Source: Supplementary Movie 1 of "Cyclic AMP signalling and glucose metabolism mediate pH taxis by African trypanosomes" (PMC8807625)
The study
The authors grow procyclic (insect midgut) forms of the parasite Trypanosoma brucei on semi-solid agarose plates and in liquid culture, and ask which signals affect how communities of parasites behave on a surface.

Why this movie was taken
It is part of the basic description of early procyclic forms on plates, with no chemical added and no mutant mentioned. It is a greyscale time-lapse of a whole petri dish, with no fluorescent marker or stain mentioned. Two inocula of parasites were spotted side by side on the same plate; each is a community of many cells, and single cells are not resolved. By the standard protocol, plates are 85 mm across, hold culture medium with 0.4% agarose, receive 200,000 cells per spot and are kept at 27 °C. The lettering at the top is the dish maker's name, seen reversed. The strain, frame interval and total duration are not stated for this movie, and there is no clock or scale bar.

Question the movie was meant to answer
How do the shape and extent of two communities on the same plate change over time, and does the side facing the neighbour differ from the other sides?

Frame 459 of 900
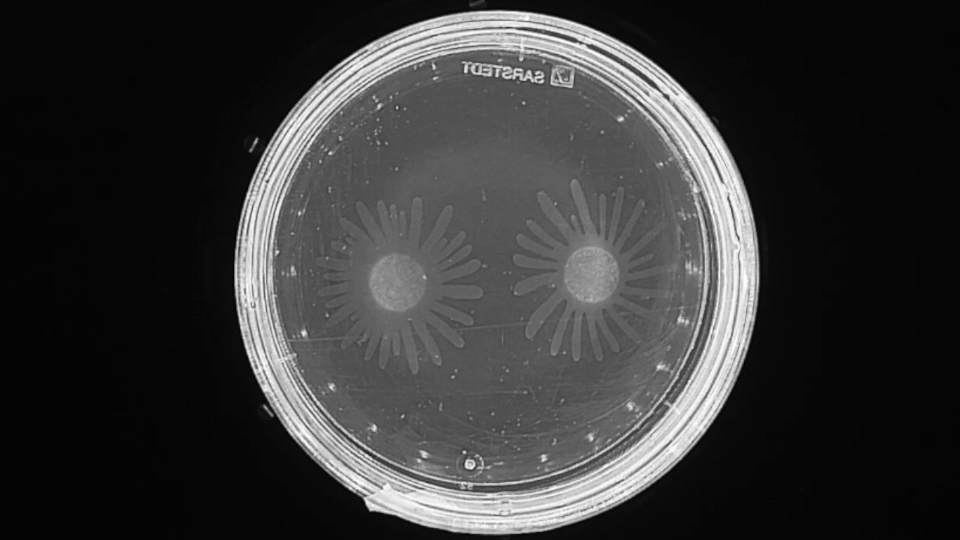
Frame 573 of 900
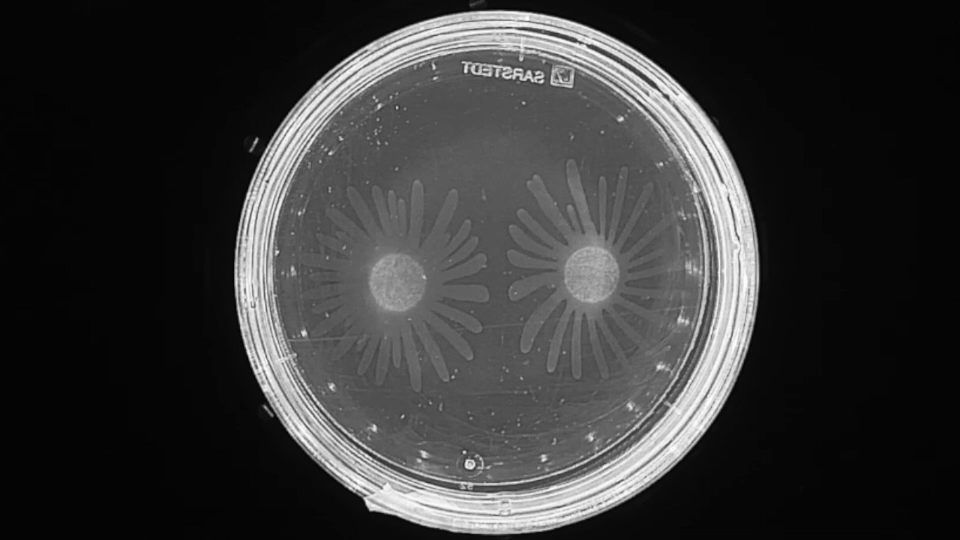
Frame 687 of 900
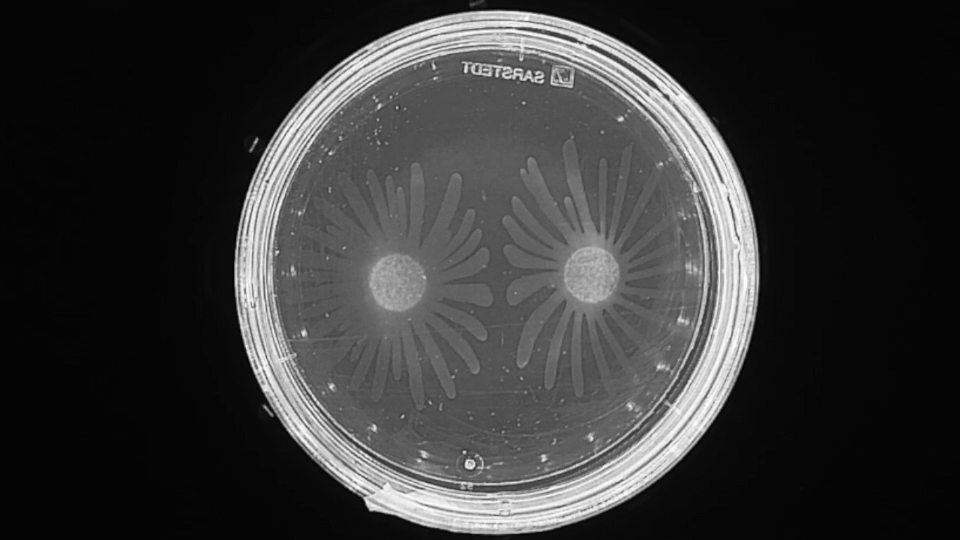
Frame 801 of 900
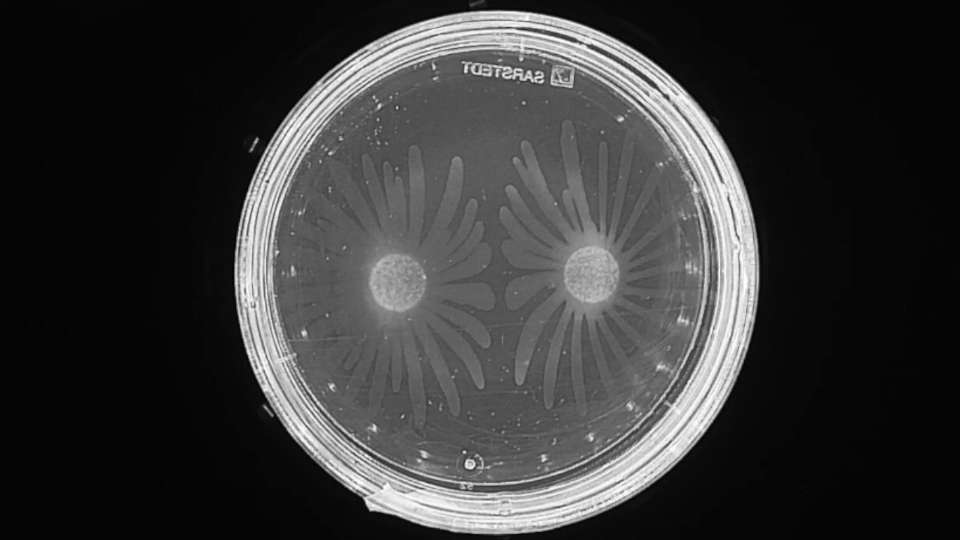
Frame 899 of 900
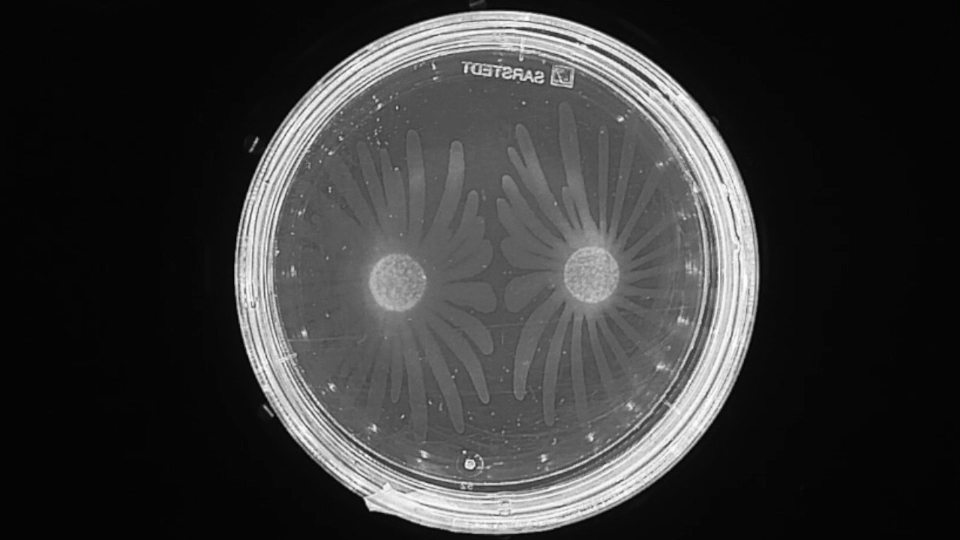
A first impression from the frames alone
Projections of the same community fuse, while the two communities stay apart. Seen: stalled neighbouring projections widen and join, up to three on each side, while the corridor to the other community stays open at about 1.4 mm. Known: these communities acidify plates and early forms avoid acid. Inference: a simple rule of avoiding any released product should also keep siblings apart. Sibling tips may share one flat gradient, while opposing tips meet a rising one. Alternatively, cells may tolerate their own community more than another, or the fluid films of siblings may merge because they share a source.

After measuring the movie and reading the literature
Sibling fingers join because they started closer together
On one plate, 4 of 12 gaps between neighbouring fingers of the same parasite colony closed while the single strip between the two colonies stayed open, but the strip was still narrowing and 7 of the 12 sibling gaps also stayed open, so starting distance is enough to explain the contrast.

The test that would settle this, two communities started as close together as sibling fingers, does not exist in this material, and neither pH nor fluid height was imaged. The cause below is inferred from one plate.

Two communities of insect-stage trypanosomes grew towards each other. The first reader saw fingers of the same community join while the two communities stayed apart, and thought a plain 'avoid what we release' rule should keep siblings apart too.

The picture is right but narrower than stated. Of 12 sibling gaps followed in the facing sectors, 4 closed at one or more of the outer radii, 1 closed only nearer its root, and 7 stayed open. Those that closed did so at their outer flanks, mostly between frames 745 and 891, leaving slits of bare agar behind. The plate did not move. A pixel is about 0.16 mm, so a thinner cell-free line could persist. The single corridor between communities was open at the end, 1.30 mm at its narrowest.

Starting distance is enough to explain the contrast. The gaps that closed were about 0.66-1.21 mm at frame 501, when the tabulated corridor rows were 4.3-18 mm. The corridor was not held at a fixed width: it shrank from 1.56 to 1.30 mm between frames 801 and 891. Several sibling gaps of 1.2-2.5 mm were equally unjoined at the end.

Matched-width rates are mixed. The corridor closed faster than sibling gaps in 2 of 3 width bins (0.36 against 0.18, and 0.42 against 0.24 mm per 100 frames) and slower in the third (0.31 against 0.45). The points are correlated, and corridor rows include advancing tips whereas sibling gaps are mostly flanks, which favours a fast corridor. The corridor minimum also slows at the end. So a rising gradient between opposing tips remains possible, and behaviour below 1.3 mm is unknown. Self-recognition has no positive support, but is not excluded at that range.

The source's paired plate reads pH 6.95 between communities and 6.95/6.94 in their centres on day 7, with broad siblings and a thin line between communities. This fits a flattened gradient, on another plate.

The paper cites this movie for avoidance and uses acid to explain both sibling spacing and avoidance between communities; I found no remark on late sibling joining. Merging of early groups and later avoidance were described in 2010, and a self-repellent model gives merging fingers. The other three movies have one community each. What is left is a small, measured addition with an ordinary explanation.

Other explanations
Figures are chances of contributing and need not sum to 100%.
1. Siblings share a flat gradient, opposing tips meet a rising one: about 30%. For: outward advance towards the neighbour stalls; corridor slower at 2.4-3.2 mm and decelerating late. Against: corridor faster in the other 2 of 3 bins; day-7 pH equal between and within communities on the source's plate. Untested here: no pH in this movie.
2. Self versus other recognition: about 5%. For: 0 of 1 corridor closed. Against: 7 of 12 same-community gaps stayed open too; the two inocula may be the same cells (strain not stated). Not excluded below 1.3 mm.
3. Capillary merging of sibling fluid films as the last step: about 30%. For: distal bridging with trapped slits. Against: closure is gradual at this resolution. Film height untested.
4. Optical or compression effect: about 7%. For: 0.16 mm pixels. Against: narrow slits stay visible elsewhere, closure is gradual, drift at most 0.25 px.

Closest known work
Nearest opened: PMC2813273 (passages). Same: opposing projections halt or divert; early groups merge and later groups avoid; parasites 'may choose to include them in the group or to avoid them'. Differs: the merging there is of small early groups, not flanks of late projections.
PMC13489481 (passages): an agent-based model with negative autochemotaxis in which fingers branch and merge at higher signal diffusion. Same: a self-repellent rule permits sibling merging. Differs: simulation.
PMC4214818 (passages): early forms avoid early and late communities; nothing on sibling fusion in the passages read.
PMC11653114 (passages and part of text): quantifies repelled colonies, not sibling gap closure.
PMC8857193 (search abstract only, not opened): Bacillus swarms merge if kin and form boundaries if not.
PMC8807625: source, opened.
Left as new: only the measured late closure of 4 of 12 sibling gaps on one plate, with the width comparison to the corridor.

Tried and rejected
Drift as the cause of closure: rejected, at most 0.25 px. A fixed 1.4 mm corridor: rejected, 1.56 to 1.30 mm between frames 801 and 891. General sibling fusion: rejected, 7 of 12 gaps stayed open. Other movies as replicates: unsuitable. Corridor rows y=262, 275 and 305 include clefts or jumps as tips arrive, so only y=250 and 300 and the row minimum were used for the trend. Outer tracks of left +39 and right +3 deg jump between gaps and were not relied on for widths, but they were among the pooled sibling rates.

